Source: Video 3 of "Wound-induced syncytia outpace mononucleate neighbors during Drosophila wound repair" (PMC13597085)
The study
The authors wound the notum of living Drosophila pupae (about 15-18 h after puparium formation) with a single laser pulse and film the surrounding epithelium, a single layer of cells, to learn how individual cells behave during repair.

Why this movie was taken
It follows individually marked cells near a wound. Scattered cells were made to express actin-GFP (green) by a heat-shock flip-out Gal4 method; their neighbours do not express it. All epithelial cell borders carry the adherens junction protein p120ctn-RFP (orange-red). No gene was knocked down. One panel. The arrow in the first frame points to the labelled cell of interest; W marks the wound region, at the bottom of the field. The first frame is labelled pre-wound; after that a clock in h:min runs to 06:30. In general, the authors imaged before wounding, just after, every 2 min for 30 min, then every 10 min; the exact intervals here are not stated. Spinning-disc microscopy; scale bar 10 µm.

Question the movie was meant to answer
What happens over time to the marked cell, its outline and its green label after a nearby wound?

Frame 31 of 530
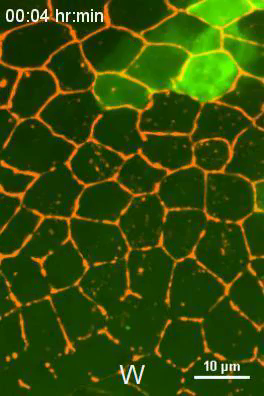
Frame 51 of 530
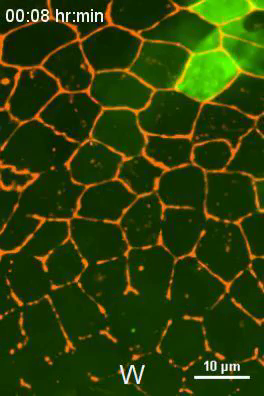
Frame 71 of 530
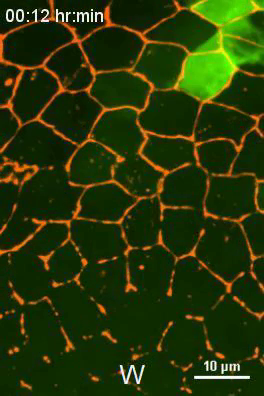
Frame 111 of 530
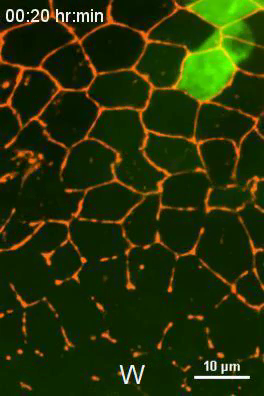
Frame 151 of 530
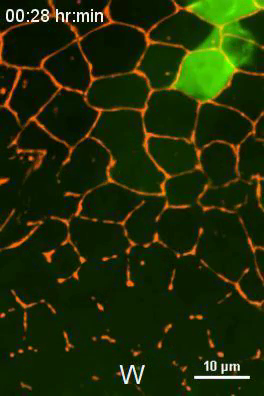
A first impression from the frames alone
Cytoplasm mixes within minutes, while the p120ctn belts between the same cells persist for hours. Seen: between the 0:00 and 0:02 frames the unlabelled first recipient fills evenly with actin-GFP up to its outline while the marked cell dims. A third cell follows by 6-8 min. The belts crossed by the label stay continuous. The belt between the first recipient and third cell is lost only around 3:00, and the ring of the marked cell only by about 3:50. In contrast, the third cell and the small wound-side cell lose their shared belt by 12 min. Known: gap junctions are too narrow for actin-GFP. Inference: openings form in the lateral membranes below the adherens belt, and removal of the junction is a separate, locally controlled step that may take minutes or hours. Counting lost borders would then miss many fused cells early on.

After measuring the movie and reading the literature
Cells share contents long before borders vanish
Within minutes of a nearby wound, fly skin cells share their contents while the junction lines between them stay visible, in this movie for more than two hours; the source paper already reports this as evidence of cell fusion.

When a fly pupa's skin is wounded, nearby cells can fuse. The first reader saw cells share contents within minutes while the junction lines between them lasted for hours. This is real, and it is already in the source paper.

Before the wound the marked cell measures 185 in green and its neighbour 59. At 0:04 they read 101 and 106, over a background near 51. A bright cell next door that does not share loses far less, so bleaching is not the cause. A third cell rises only at 6 min, from 57 to 71, as the first recipient falls.

The lines last far longer. Relative to other borders in the same frame, the border between marked cell and first recipient is at full strength at 40 min and 0.33 at 2:20. The next border is at 0.17 at 2:50. A border nearer the wound goes from 1.05 to 0.12 between 6 and 12 min, so the measure detects loss. In Video 6 cells level out by 4 min across an unbroken line that gaps at about 24-28 min. That makes 3 of 3 measurable borders. Video 2 agrees by eye only, because its green is saturated.

Some results cut against the reader's version. Several lines have gaps at 0:00-0:04, including the one that the label crosses first; they close by 8-10 min, and a control border weakens too, so focus is the simplest cause. The marked cell's ring shrinks to a spot at about 3:20-3:40 rather than being taken apart. Red fades strongly, so late times are approximate. The short delay near the wound is not shown, because when those two cells mixed is unknown. Whether the right-hand neighbour shares label is not settled.

The paper states that mixing came before border breakdown in 11 of 11 cases, by more than 10 min, and came one or more hours before shrinking, citing this movie. I could not see its figures. Its Discussion considers openings near or below the junction and does not decide. A lateral opening is therefore plausible, already raised, and untestable in a flat movie. The gap-junction exclusion is weak on its own, since rectal papilla cells share large proteins through a route that needs gap-junction proteins, though that takes hours. What is left is a small list of delays.

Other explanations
1. Recipient green is a basal sheet or out-of-focus light from M (0.03). For: blurred green lies over other cells near M and N, and there is no z information. Against: A fills to its outline and equals M by 0:04 while M falls; B then rises as A falls.
2. Large-protein sharing without membrane breach, as in rectal papillae (0.04). For: persistent belts. Against: minutes, not hours; the paper reports nuclei moving into syncytia (7 tracked) and later belt loss.
3. Opening at the belt itself, still fusion (about 0.4 as the site). For: the M-A belt has a gap at 0:00 as mixing starts. Against: a control border also weakens, gaps close again, and the shared belt in Video 6 has none. A focus or projection effect just after wounding is the simplest cause.
4. Bleaching or display scaling explains M dimming (<0.02): N does not follow it.
5. Red fading explains the late belt loss (0.1, for exact times only): M-A and A-B fall below the control border in the same frames, though that control also weakens after 2:30.

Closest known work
PMC13597085 (source, opened): same movie and same claim. Left over: lags for two borders in one chain, and early gaps that may be focus.
PMC7655102 (opened, passages): Drosophila rectal papillae share proteins of at least 62 kDa with apical junctions and lateral membranes kept, needing gap-junction proteins, with no clear breach; developmental, six hours, no wound. It weakens 'gap junctions are too narrow' as an exclusion.
PMC479041 (opened, passages): larval epidermal wounds form syncytia from about 1 h, seen by loss of Fasciclin III and Coracle and by electron microscopy; no mixing-before-loss timing in the passages read.
PMC7860123 (search opening only): adult fly wound syncytium by fusion and endoreplication.

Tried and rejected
Frame-change check: 53 true time points. Watershed tracking worked for M, A and controls early; it lost B at 0:02-0:04, merged B with the wound-side cell from 0:10 and failed for M after 2:00, so B was re-measured with fixed boxes including pre-wound and more controls. A gap in M-A as the mixing route: present at 0:00 but not specific and absent on the Video 6 shared belt. Video 2 levelling: not measurable, saturated. Figure 2: unavailable twice. Ten title-and-abstract searches found no earlier wound report with this timing.

